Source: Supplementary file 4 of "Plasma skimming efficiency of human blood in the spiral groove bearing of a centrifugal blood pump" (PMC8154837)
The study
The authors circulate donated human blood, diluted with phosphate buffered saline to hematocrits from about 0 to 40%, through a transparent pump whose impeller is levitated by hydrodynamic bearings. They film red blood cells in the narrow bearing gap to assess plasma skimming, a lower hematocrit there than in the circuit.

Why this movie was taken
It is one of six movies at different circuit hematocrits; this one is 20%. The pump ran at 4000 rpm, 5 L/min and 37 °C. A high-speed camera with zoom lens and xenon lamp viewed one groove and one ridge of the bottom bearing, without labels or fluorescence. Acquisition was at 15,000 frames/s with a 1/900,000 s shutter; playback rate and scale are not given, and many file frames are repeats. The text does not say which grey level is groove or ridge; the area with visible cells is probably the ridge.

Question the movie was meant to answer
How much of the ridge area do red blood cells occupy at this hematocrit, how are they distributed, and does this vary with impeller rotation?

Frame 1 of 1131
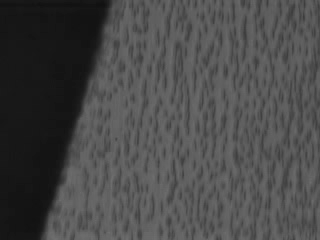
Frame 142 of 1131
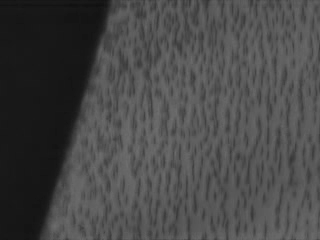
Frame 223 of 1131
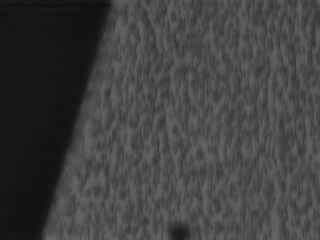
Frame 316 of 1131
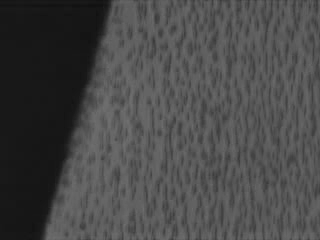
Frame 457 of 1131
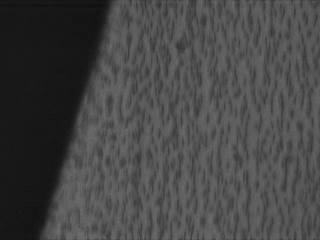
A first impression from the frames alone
Red cell cover swings about six times per impeller turn, with fixed unequal depths and one deeply depleted sector. Frames: cover falls from an overlapping layer to widely spaced cells near 323, 700 and 1072. Shallower minima occur near 1-29, 387, 511, 763-779 and 883. The series repeats about every 376 file frames, which matches one turn at 4000 rpm once repeated frames are counted. Inference: a once-per-turn tilt alone cannot produce several swings of different depth. An uneven bearing face, vane-linked pressure pulses or higher-frequency wobble could. A single time-averaged skimming value would hide a sector where the film is nearly free of cells.

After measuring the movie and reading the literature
Red-cell film thins six times per turn
In one blood pump, the layer of red blood cells in the thin bearing gap thinned and thickened six times per impeller turn, in the same uneven pattern every turn, and the impeller happens to have six vanes, though what drives the pattern was not tested.

The cause of this pattern could not be tested: there is no vane marker, gap sensor or second speed. What follows separates what is seen from what is inferred.

In this pump the impeller floats over a grooved face, and red cells are largely kept out of the thin film above each ridge. The first reader said cell cover swings about six times per turn with fixed, unequal depths. In the 20% movie cover normalised to local plasma brightness varies between 0.24 and 0.74. It has six minima in 3 of 3 turns, with depths recurring to about 0.02. The four unsaturated movies, 10 to 25%, give six in 12 of 12 turns, but only at a lenient dip limit; stricter limits keep 4 to 6. The spectrum needs no such limit: order 6 carries 41-45% of cover variance in those four movies. At 35% cover saturates and does not measure cells. All movies show one pump design, so they are not independent.

Lighting is not the cause. Impeller markings pass through the view, but at 10% the plasma background has almost no six-fold term while the cell count does, and the emptiest frames show a sharp bearing face. At 20% the emptiest sector still holds over 250 cells, so 'nearly free of cells' overstates this movie.

The reader's view that tilt alone is insufficient is supported: simulated tilt and warp with clipping gave at most 7% at order 6. The Methods give six vanes. A vane-linked cause is likeliest but rests on a matching number; pressure, a six-lobed shroud and drive magnets remain open. An earlier hint that exclusion itself varies, beyond gap height, failed a sensitivity check and is withdrawn.

The authors already plot occupancy against impeller angle for three turns, mention 'significant variations' and average them (Figs 4 and 5). Six-foldness is not evident in their curves, and their 20% curve does not fit this movie better than chance in my rough digitisation. So the dominance of order 6 is shown for these movies, not for all replicates.

Nearest work on a related pump plots occupancy over time without order analysis in the passages read. The result is real in these movies, mostly visible in the source figure, and adds one modest element: the leading order equals the vane number. A mean efficiency hides sectors of quite different cell load.

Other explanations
1) Lighting or impeller markings: dark bands recur at about 92 and 217 degrees, but cell count keeps order 6 when the background does not (10% movie). About 3% as main cause.
2) Tilt or warp alone, made complex by clipping: simulated maximum 7% at order 6. About 2% as sufficient; likely contributes to unequal depth.
3) Six-featured impeller face (vane joints, shrink marks): fits equally. About 32%. No profile.
4) Vane-linked pressure or axial motion: fits equally. About 33%. No sensor.
5) Drive-magnet poles, other six-fold forcing or higher wobble: about 30%. Pole number searched for, not found.
6) Gap height only v changing exclusion: not separable. The optical-density max/min ratio looked larger at low hematocrit when the clear level was taken as 104, but a sensitivity check undoes it: at 106 the 10% movie (3.2) falls below 15% (4.2), and at 120 all six lie between 1.5 and 2.0. I withdraw it as evidence.
7) Duplicate or spliced frames: excluded.

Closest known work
PMC8154837 (opened, source) is nearest: same pump, same movies, Q plotted against impeller angle. New here: only the measured dominance of order 6 in the movies and its match to vane number.
PMC11345322 (opened in passages): similar bearing, other pump; occupancy over 100 ms at 1% hematocrit and flow direction at 20 frames of a turn; no impeller-order analysis in the passages read; figures not seen.
PMC12960318 (opened in passages): levitated CentriMag impeller, tilt of about +/-130 micrometres per turn and precession; supports low orders; no cells in a gap.
PMC9700676 (abstract only): bearing vibration in an industrial pump tied to shaft and blade-passing frequency; no blood.
PMC6589295 (abstract only): simulated pulsatile flow effect on spiral-groove suspension; no cells.
The 2015-2016 Murashige and Sakota papers on this gap could not be opened and might contain it.

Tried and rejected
Optical-density ratio as proof of changing exclusion: withdrawn, depends on the assumed clear level. Global grey thresholds: mixed with brightness. Cell count at 25-35% and cover at 30-35%: saturated. Dip counting with stricter limits: 4-6 per turn in the 10-25% movies. Texture angle as a test of pulsing flow direction: no repeatable six-fold signal in this movie (turn r=0.11, order 6 5%); the 10% movie did show a modest one (turn r=0.54, order 6 19%), which may only reflect few cells over fixed scratches. Matching the movie to Fig. 3: failed. Spatial sweep: not tested, scale not given.

